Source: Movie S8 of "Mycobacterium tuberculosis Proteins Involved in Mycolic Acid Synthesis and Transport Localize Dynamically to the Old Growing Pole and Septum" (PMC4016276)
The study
The authors express fluorescent fusions of Mycobacterium tuberculosis proteins in the non-pathogenic model Mycobacterium smegmatis mc2 155 and film where they are during growth and division. InhA is a reductase of the FAS-II system, which makes mycolic acids, major lipids of the cell envelope.

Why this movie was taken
It is one of a series comparing FAS-II enzymes with Wag31, a DivIVA ortholog involved in growth and division, used as the reference marker. mCherry-Wag31 (red) is expressed constitutively; GFP-InhA (green) is induced with 0.02% acetamide. Live cells grow under an agar pad at 37 °C; wide-field microscopy. Time zero follows three hours of pre-incubation on the pad. Left panel: bright field (blue), GFP and mCherry merged; right panel: GFP and mCherry only. One frame every 15 min, 72 frames, printed clock 00:00 to 17:45 h. Scale bar 5 µm.

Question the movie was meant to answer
Where in the cells are GFP-InhA and mCherry-Wag31 over time as the bacteria grow and divide, and how do the two signals relate?

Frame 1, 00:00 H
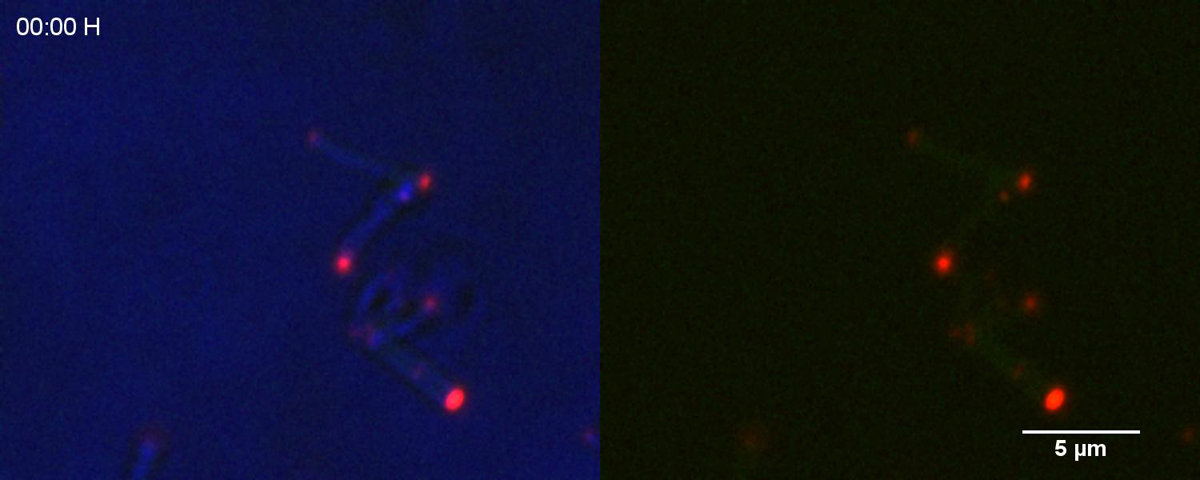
These are *Mycobacterium smegmatis* rods, which elongate by adding new wall at their poles rather than along their sides. In other work, Wag31 gathers at the curved pole membrane and organises this growth, usually more at the old pole than at the new one, and it also appears at the septum before division. Each new stretch of envelope needs mycolic acids. InhA performs the last, NADH-dependent reduction in each FAS-II elongation cycle, so the movie asks whether this soluble enzyme is concentrated where the envelope is built or spread through the cytoplasm.

At the start, a few rods roughly 4 to 5 µm long touch end to end at sharp angles, an arrangement probably left by earlier snapping divisions. mCherry-Wag31 is already assembled into compact foci at the cell ends. The foci are very unequal: one pole of the lowest rod is far brighter than its other end, which fits old-pole dominance, although pole age cannot be known yet. Weaker spots lie just behind some poles and could be small Wag31 assemblies or young division sites.

GFP-InhA is barely above background, a faint haze along the cell bodies with no distinct focus. Little fusion has accumulated so far, so its localisation remains open.

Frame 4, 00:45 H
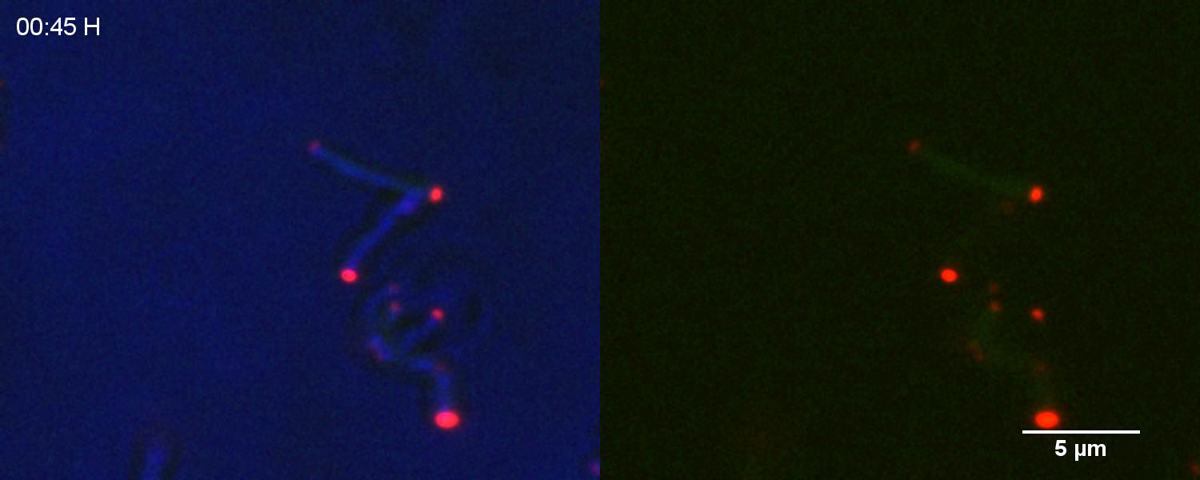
The lowest rod has divided by snapping. It was straight at the start, but by 00:15 it had bent sharply at the weak mCherry-Wag31 spot, and it kept that angle through 00:45. That spot was therefore a division site. In other work, the septum is already complete when the outer wall tears on one side, and the daughters swing around the remaining hinge within milliseconds, so the 15-minute sampling catches only the result.

The division also settles relative pole age here: the faint Wag31 at the hinge marks new poles, while the very bright focus sits at its cell's older pole, supporting old-pole dominance. Yet the short daughter carrying that focus does not measurably lengthen, staying near 2 µm, whereas the uppermost rod has grown by roughly half a micrometre with a less massive focus. Other foci look sharper at 00:45 largely because of refocusing, so this is not evidence of Wag31 recruitment.

GFP-InhA is slightly easier to see along the uppermost rod, but remains diffuse, with no enrichment at the bright Wag31 poles or the hinge.

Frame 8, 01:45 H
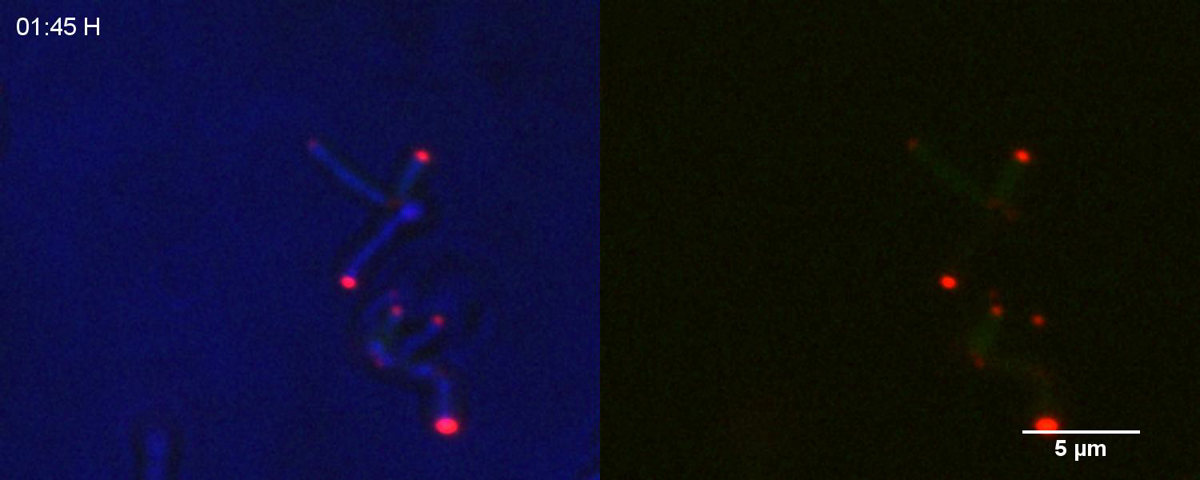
The uppermost rod has now divided by snapping too. It was still one gently curved cell at 01:00, but by 01:15 the part carrying the bright mCherry-Wag31 pole had swung into a sharp V, and it holds that angle through 01:45. A faint Wag31 spot was already visible at 01:00 about 2 µm from the bright pole, just where the hinge then forms, so a little Wag31 marked the septum before the wall gave way. The daughters are unequal, about 4.3 µm and 2.3 µm, and the shorter one inherits the bright pole. Only faint Wag31 marks the new poles at the hinge, beside the neighbouring rod's own faint end. In other work, a newborn pole starts with about a tenth of its final Wag31 and fills over hours [PMC6978421], which fits this scarcity. Elongation elsewhere is too slight to separate from drift and refocusing.

Both daughters keep a dim, diffuse GFP-InhA haze, consistent with cytoplasmic enzyme simply being partitioned at division. A short cell in the lower cluster shows somewhat more GFP-InhA, while the rod below the new hinge shows almost none, so fusion levels probably differ between cells. InhA remains unenriched at Wag31-rich poles.

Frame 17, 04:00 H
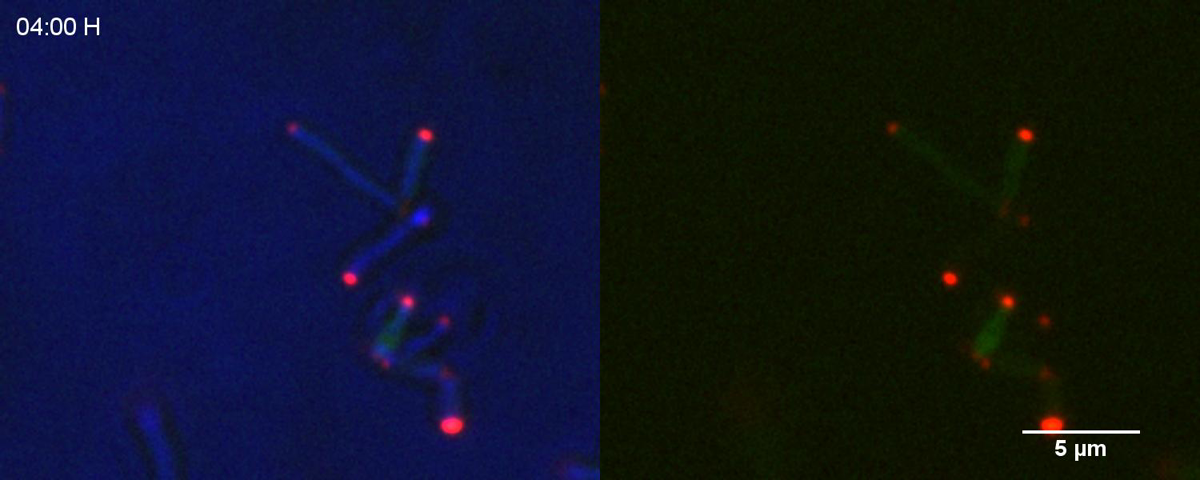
The growing cells are now elongating and building up GFP-InhA, with no new snapping division visible. The upper V-shaped pair lengthened steadily, the longer daughter from about 4.2 to 5.8 µm and the shorter from about 2.4 to 3.2 µm. Both gained roughly a third, although the longer one has only weak mCherry-Wag31 at its outer pole, so focus brightness does not simply set elongation rate. The rod below the hinge stays near 4 µm despite its bright Wag31 pole and has almost no GFP-InhA. It may be metabolically sluggish, or tilted so that growth is hidden.

GFP-InhA rises most in the short lower-cluster cell, probably through continued acetamide induction outpacing dilution by growth. It fills the cell body without concentrating at the Wag31-bright pole, as expected of a largely cytoplasmic enzyme, though wide-field blur could hide a weak membrane pool.

At the first division's hinge, Wag31 has become a clearer focus since 02:30, consistent with gradual new-pole maturation, but it remains far dimmer than the old pole.

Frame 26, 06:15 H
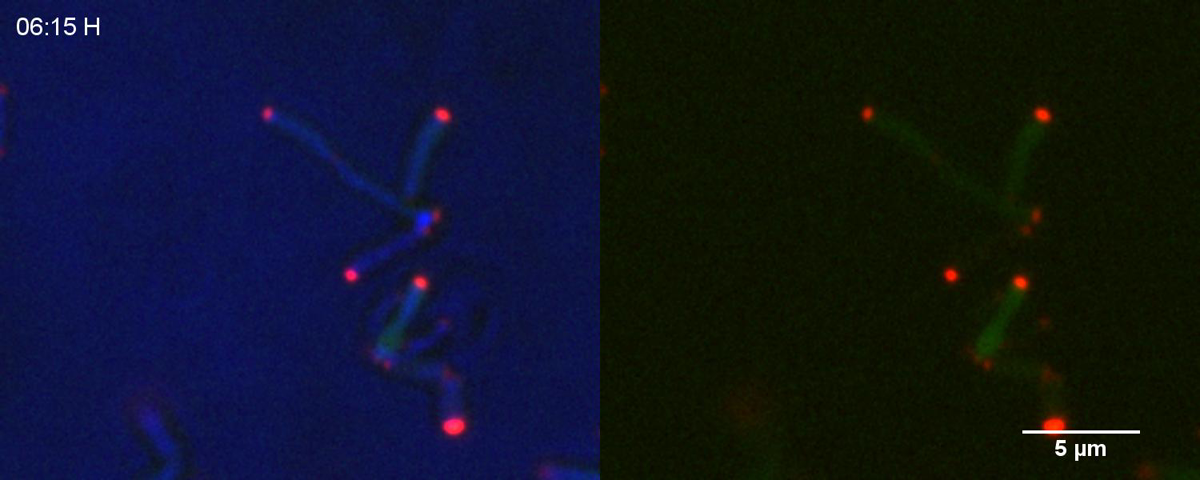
The growing cells keep extending from Wag31-marked poles, and the longer upper daughter may be preparing to divide. It lengthens from about 5.9 to 8.4 µm. Its outer Wag31 focus brightens as that pole advances, while its new pole slides past the neighbouring rod's end and itself gains Wag31, suggesting growth at both ends. From about 05:00 a very faint Wag31 spot persists near mid-cell, probably an early septal site, though no division is visible.

The short cell richest in GFP-InhA grows from about 2.7 to 3.7 µm, mainly because its bright Wag31 pole moves away from an almost stationary base. GFP-InhA fills the lengthening body but does not peak at that pole or at the other cell's mid-cell spot.

The rod below the hinge and both daughters of the first division, one with a huge Wag31 focus, barely change. A large Wag31 assembly is therefore not sufficient for growth. All three have little GFP-InhA, perhaps because sluggish cells make less of the induced protein.

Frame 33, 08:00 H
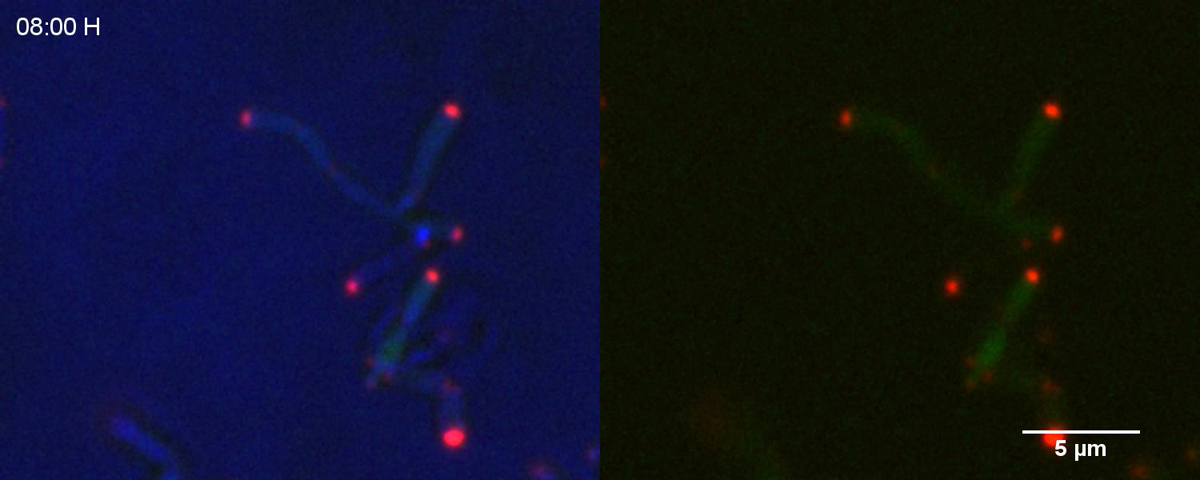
The new poles of the growing cells are now becoming growth sites in their own right. The longer upper daughter extends from about 8.4 to over 10 µm. Its formerly faint new-pole mCherry-Wag31 focus brightens about one and a half times and pushes well past the neighbouring rod's end, while its outer pole also advances and the body bows. In other work, mycobacterial new poles start fast growth only after a lag, during which Wag31 builds up with a time constant of about 2.4 h [PMC6978421], and this fits that pattern. The faint mid-cell Wag31 spot persists without a visible division.

The InhA-rich cell lengthens from about 3.7 to 5.4 µm. Its base, nearly stationary before, now extends too: by 07:30 a separate Wag31 spot appears at its tip, beyond its neighbour's end.

GFP-InhA follows the cell body into these extensions. From about 07:00 a narrow dip divides that cell's GFP-InhA into two bodies and stays in place while both tips move away, as an early division boundary would. The basal body is the brighter, away from the strongest Wag31 focus, though thickness or overlap with the neighbour could add to this. Nothing here shows recruitment to growing poles. The sluggish cells still do not lengthen.

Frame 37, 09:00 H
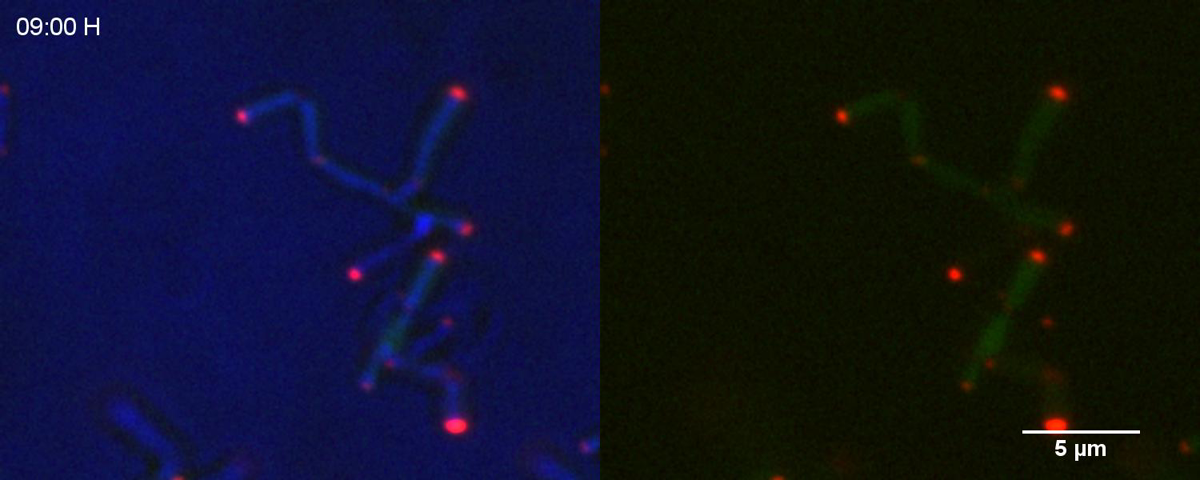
The longer upper daughter is now bending into a zigzag, and its faint mid-cell mCherry-Wag31 spot proves to lie at one of the corners. The kink there is already visible at 08:15 and tightens over successive frames. This strengthens the reading of that spot as a septal site, but the gradual bending looks less like a single snap than a septum yielding, or a growing cell buckling because its outer pole hardly moves. Separation is therefore likely but unproven. Its contour has grown from about 10.7 to 12.6 µm, and weaker Wag31 spots now flank the centre, one at the outer bend and one in the inner half, perhaps the next division sites.

The InhA-rich cell lengthens from about 5.2 to 6.3 µm, with its basal tip clearly advancing. A faint Wag31 spot near a dip in its GFP-InhA supports an early division boundary.

GFP-InhA still fills the bodies without peaking at poles or kinks. The sluggish cells remain unchanged.

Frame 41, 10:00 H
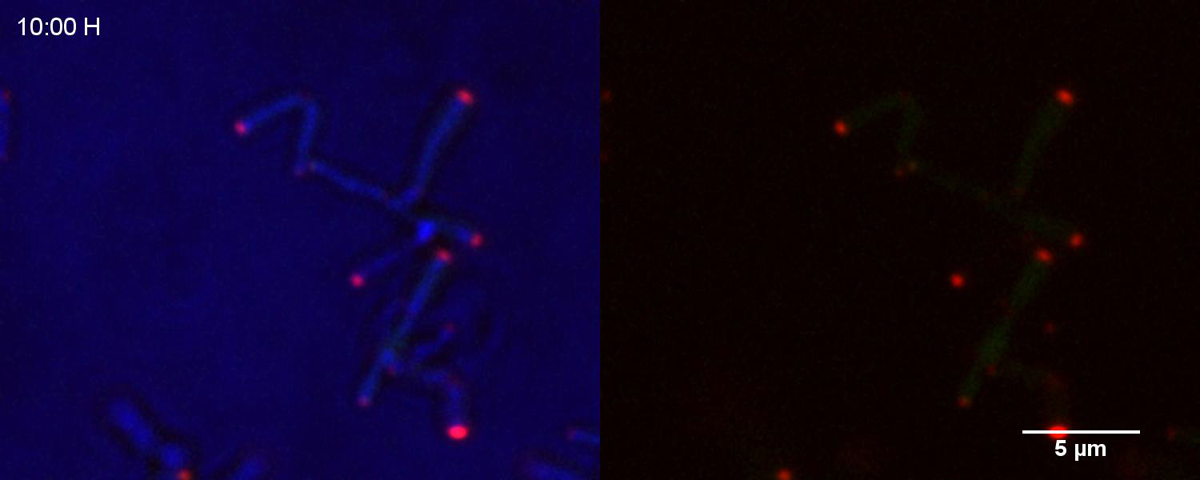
The longer upper daughter has now almost certainly divided at its tightening kink, settling the doubt in the last note. The single mCherry-Wag31 spot there stretches by 09:15, splits into two by 09:30 and is clearly offset by 10:00, so each daughter has its own new pole. The tips slide past each other as the cells grow from about 5.4 to 6 µm and 7 to 7.8 µm. Weaker Wag31 spots at the outer bend and in the inner cell persist as possible next division sites.

The inner daughter's new-pole focus also carries some GFP-InhA signal, the first hint of overlap with Wag31. It could be local enrichment of FAS-II enzyme at fresh envelope, but overlapping tips could also sum diffuse GFP. The weaker fluorescence at 10:00 accompanies dimming of the whole image, so it does not show protein loss.

The InhA-rich cell reaches about 7 µm, mainly through its basal tip, but stays straight and undivided at its GFP-InhA dip. The sluggish cells remain unchanged.

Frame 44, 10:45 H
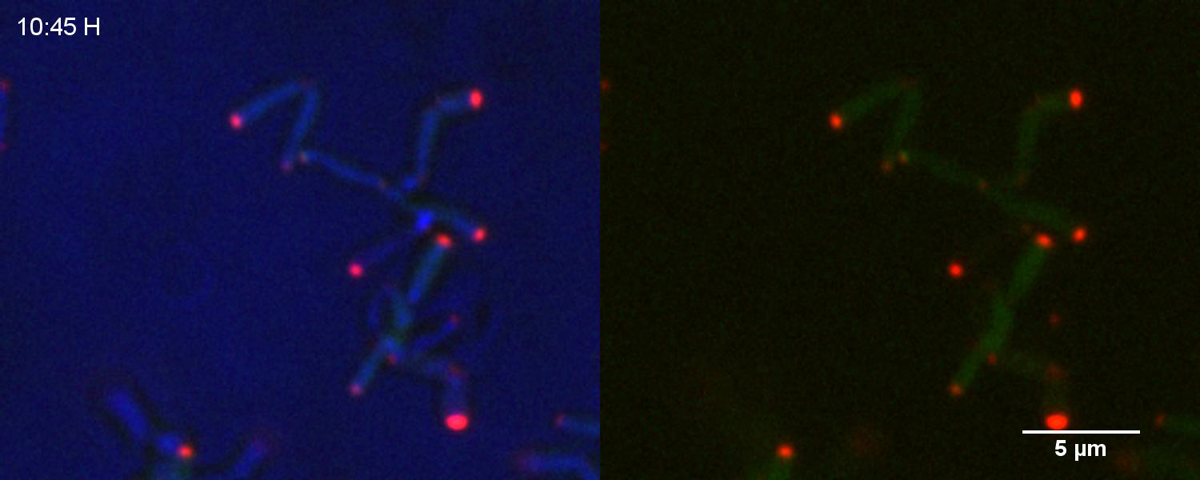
Two more growing cells now appear to be dividing, one abruptly. The upper short daughter is gently curved at 10:00 but sharply bent at 10:15, and it holds that angle, as expected of a snap. It had reached about 4.5 to 5 µm, and the outer piece carrying the bright mCherry-Wag31 pole is again the shorter, about 1.8 against 3 µm. A faint Wag31 spot at the bend by 10:45 fits a division site with young poles.

The InhA-rich cell develops a step at its GFP-InhA dip by 10:30 and a kink by 10:45. The dip was therefore probably a septum splitting the cytoplasm into two GFP-filled compartments.

The inner daughter's mid-cell Wag31 spot persists, with only a slight bend there. Its new-pole focus keeps some GFP signal while the neighbouring tip slides farther past, slightly favouring local InhA enrichment, though nearby cytoplasm could still contribute. Bright Wag31 poles show none. The general GFP rise accompanies a brighter background, so it does not show new synthesis.

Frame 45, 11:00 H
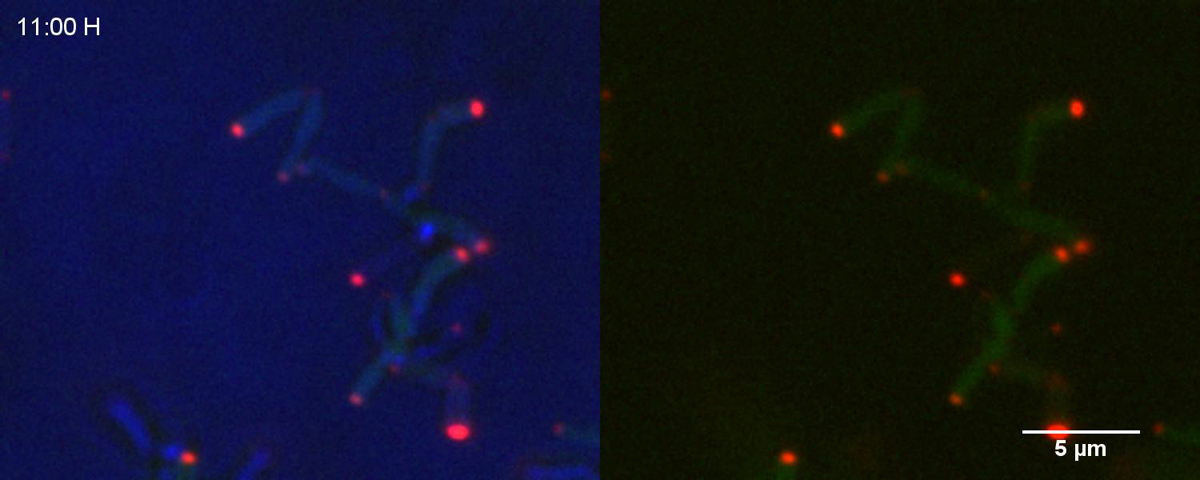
The InhA-rich cell has now almost certainly snapped apart at its GFP-InhA dip. After slower kinking, its upper part swings by 11:00: the bright mCherry-Wag31 pole moves about 0.8 µm sideways to lie beside a neighbour's pole, while the basal tip hardly moves. The two GFP-filled bodies are offset at the hinge, as expected once a septum has closed and the outer wall has torn. The daughters are unequal, about 3 and 4.3 µm, and the shorter again inherits the bright pole. Very little Wag31 marks the new poles. The upper daughter also bows, perhaps pushed against its neighbour.

GFP-InhA remains in both bodies without a peak at the hinge or bright poles, consistent with soluble enzyme being partitioned. The inner daughter's new-pole focus no longer has distinct GFP, which weakens my earlier leaning toward local InhA enrichment, although focus has changed too. The upper short daughter holds its bend, supporting its earlier division.

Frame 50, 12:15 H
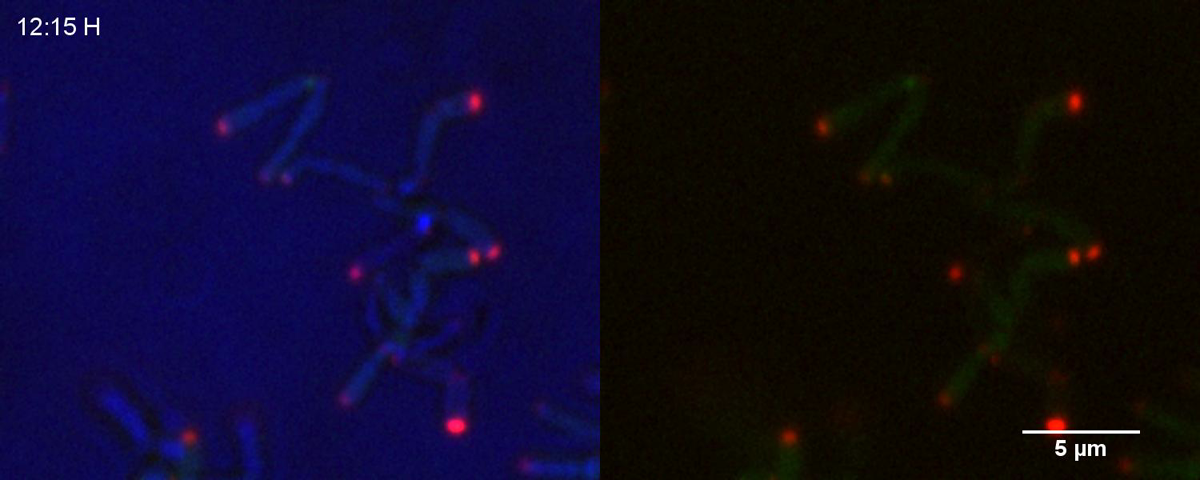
The outer daughter is building a GFP-InhA focus where it bends, the first distinct accumulation away from a crowded junction. It emerges at 11:30, is clear by 11:45 to 12:00 and remains faintly visible at 12:15, despite general dimming. It sits beside, not exactly on, the weak mCherry-Wag31 spot I proposed as a division site. Meanwhile the rounded bend sharpens and its arms grow from about 3.7 to 4.3 µm and 3.9 to 4.6 µm, so division there is likely. Local FAS-II enrichment could supply mycolic acids to new pole envelope, but a GFP aggregate is also possible.

The inner daughter's mid-cell Wag31 spot elongates and an offset develops there, suggesting separation too. Its new-pole focus again carries some GFP, leaving overlap unresolved.

In the InhA-rich pair, the upper cell folds sharply by 11:15 and the new poles slide apart into a V. With no clear Wag31 spot at the fold, crowding and continued growth probably buckled it.

The two pieces of the upper short daughter, about 2 and 3 µm, have not lengthened since their snap, although that cell had nearly doubled before it and one piece keeps a very bright Wag31 pole. The sluggish cells also stay unchanged, and bright Wag31 poles still lack GFP peaks.

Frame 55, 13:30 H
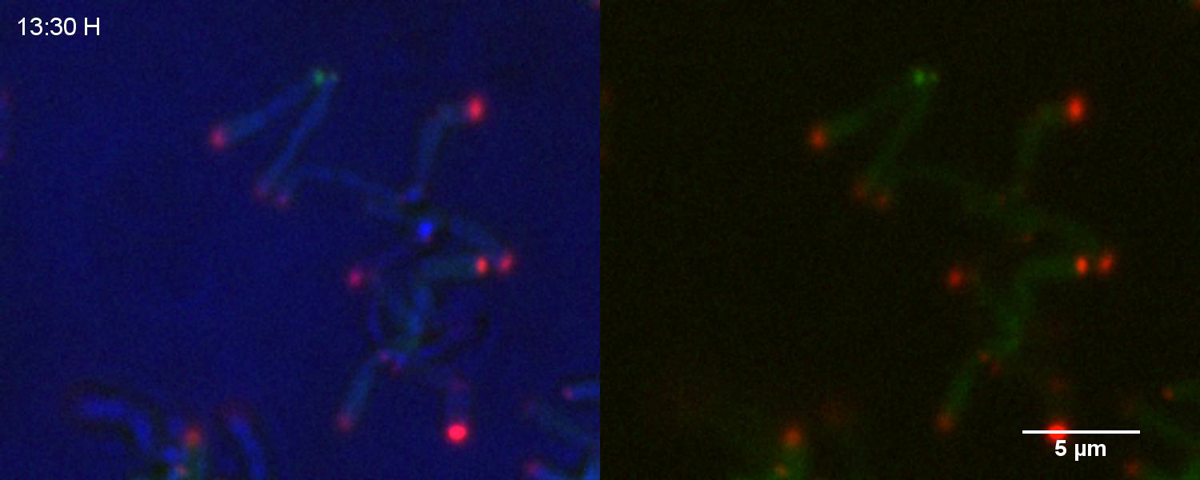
The outer daughter now very probably divides at its bend, and its GFP-InhA focus becomes two. The focus strengthens in a sharp fold from 12:30 and by 13:15 has about twice its 12:00 contrast. By 13:30 a weaker second GFP spot is resolved beside it, where mCherry-Wag31 had been faint. Other foci blur with defocus then but do not double, so the pair probably marks both new poles. The arms reach about 5 and 5.6 µm. This favours local FAS-II enrichment at a division site over a single random aggregate, although a GFP aggregate split between daughters remains possible.

The inner daughter's halves now slide past each other, making separation nearly certain. At 13:00 to 13:15 one tip near the junction carries a small GFP-rich spot and weak Wag31, so InhA may accumulate at young poles more generally. Its outer pole advances about 0.6 µm.

In the InhA-rich pair, the lower daughter's young pole grows up against the sluggish rod's bright pole by 12:30, and its Wag31 focus strengthens steadily to 13:15, another new pole maturing as it extends. A faint GFP spot also appears where this daughter seems to bend.

The brightest Wag31 poles still lack matching GFP-InhA peaks, so the two proteins overlap only partly. The sluggish cells remain unchanged.

